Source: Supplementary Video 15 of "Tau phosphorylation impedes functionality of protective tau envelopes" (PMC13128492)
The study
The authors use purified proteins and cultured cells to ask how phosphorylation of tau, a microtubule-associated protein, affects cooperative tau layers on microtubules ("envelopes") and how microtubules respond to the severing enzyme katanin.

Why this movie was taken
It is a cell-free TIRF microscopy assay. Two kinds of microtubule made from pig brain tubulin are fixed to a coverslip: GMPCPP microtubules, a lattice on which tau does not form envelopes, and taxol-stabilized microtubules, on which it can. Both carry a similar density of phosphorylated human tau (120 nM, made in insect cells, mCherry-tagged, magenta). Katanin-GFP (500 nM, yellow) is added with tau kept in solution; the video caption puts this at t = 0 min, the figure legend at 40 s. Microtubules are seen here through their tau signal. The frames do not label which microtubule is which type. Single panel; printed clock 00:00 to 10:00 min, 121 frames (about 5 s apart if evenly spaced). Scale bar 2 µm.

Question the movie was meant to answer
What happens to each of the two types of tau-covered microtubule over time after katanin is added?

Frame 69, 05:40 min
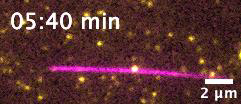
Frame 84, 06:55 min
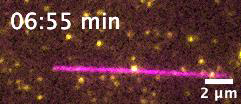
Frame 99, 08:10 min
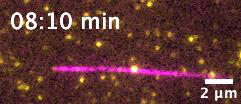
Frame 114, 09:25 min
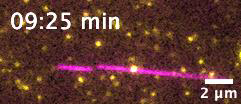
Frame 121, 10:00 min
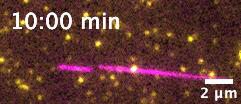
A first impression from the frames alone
A tau-protected wall breaks without a detectable katanin build-up, and the new ends do not recruit a coat. The wall kinks around 07:40 and a gap is clear by 08:20 to 08:50. No katanin spot or coat is detectable at the site beforehand. Both pieces keep dense tau to 10:00, whereas fragments of the shorter microtubule vanished within tens of seconds. The break could be mechanical failure at a lattice defect or cutting by very few hexamers. The lack of invasion at the new ends suggests protection is local along the lattice and does not depend on an unbroken envelope. This single event has no katanin-free control, and the enzyme's late activity is untested.

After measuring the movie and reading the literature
Tau-coated microtubule breaks without a visible katanin pile-up
In this one movie, about eight minutes after a microtubule-cutting enzyme is added, one tau-covered microtubule kinks and snaps with no bright enzyme build-up at the site and its new ends wear back a little; the authors already mark this cut in their figure.

The controls that would name the cause (no katanin, dead katanin, raw GFP data, labelled tubulin) are not available, so this report describes one break in one microtubule.

The break is real. Until frame 91 the halves of the taxol-stabilized microtubule lie on one line. At frames 92-93 (about 07:35-07:40) the wall kinks about 2.7 µm left of the central katanin spot, and tau dims just to the right. After about 40 s, at frames 100-101, the halves spring sideways by 3.3 pixels, about 0.24 µm, and stay apart. A gap opens to about 0.56 µm. Background spots are still and no frames repeat. An intact tube that lost only tau could not show this offset.

No bright katanin cluster is resolved at the site, although the same measurement finds the central spot and a cluster at the left tip. Synthetic spots of peak 40 were found in 35 of 36 trials, peak 20 in only 18 of 36, and 4 of 21 frames around the break are marginally above background. So the claim is 'no large cluster', not 'no enzyme'. Conversely, four katanin foci on this lattice persist without a cut.

Neither new end gains a coat. The left piece shortens by 0.37 µm after the break, and fits give 0.14 and 0.12 µm/min for the new ends beside 0.14-0.17 for the old one. Yet both new ends are flat over the last 30-40 s, and early values are partly gap opening. Published taxol ends lose 2.2 nm/s (0.13 µm/min) with 250 nM katanin and about a tenth without. This hints that katanin was still working, without proving it. In Video 16 one end loses 0.15 µm/min and the other nearly none. Whether protection is truly local is untested.

The paper already contains the event. The white arrow in the 10 min phospho-tau panel of Fig. 5d points at this gap, and the legend calls it occasional katanin severing within an envelope. Extended Data Fig. 9 counts such cuts in 127 and 132 envelopes, with more for phospho-tau. Its rate, about 0.14 per µm per min by eye, is some fifteen times higher than one cut in about 110 µm·min here, under different concentrations. That mismatch keeps mechanical failure open. The text's 'remained unsevered' is looser than its own figure.

What is left unreported is the brief kink and the lack of a resolved cluster, whereas some published cuts show katanin-bright foci. With one event and no repeat in three other movies, this is an ordinary finding already in print.

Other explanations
1. Mechanical or defect failure without enzyme. For: kink and spring-apart, no resolved spot, cut far rarer than the published rate. Against: phosphorylation dependence of cuts in the paper, shortening of the left piece. A mechanical break followed by erosion fits the movie equally well. About 28%.

2. Local tau loss (envelope fission) on an intact tube. Against: lasting sideways offset of 3.1-3.8 px, about 0.25 µm. About 3%.

3. Drift, focus or splice artefact. Against: stationary background spots, no duplicated frames. Dimming in frames 93-97 may be the kinked wall lifting out of the TIRF field, part of the event. About 2%.

4. Katanin inactive by 8 min, explaining quiet new ends. For: end positions are flat in the last 30-40 s. Against: the old end recedes through most of the movie and the left piece shortens after the break. Not exclusive of the others, and not excluded for the final minute; about 20%.

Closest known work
Nearest: PMC13128492 (source, opened). Same event, already called a katanin cut within the envelope. Left as new: only the kink interval of about 40 s and the lack of a resolved katanin cluster, n=1.

PMC6618852 (opened): katanin shortens taxol microtubules from their ends at 2.2 nm/s, 0.24 without. Similar rate; no tau, Xenopus p60.

PMC5576077 (opened): lattice integrity of taxol microtubules varies with preparation; cites Davis 2002 on defects in katanin severing. No tau, no katanin assay.

PMC3521757 (opened): single-molecule spastin and katanin binding. No tau envelopes.

Not in the open collection: PMC3093562 (Diaz-Valencia 2011) and PMC1302079 (Davis 2002); leads from titles only. The earlier envelope papers the source cites as refs 12-13 were not found by search.

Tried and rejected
Envelope fission on an intact tube: rejected by the lasting offset. Drift or repeated frames: rejected. Tau thinning at the site before the break: none beyond about 6% before frame 93. Bright transient katanin spot: none; dim ones not excluded, and 4 of 21 frames are marginally high. Steady equal erosion of old and new ends: my first reading, now narrowed, because the new ends are flat in the last frames and the early fit is affected by gap opening. One tracker run followed the microtubule and crashed; replaced by masked cross-correlation.

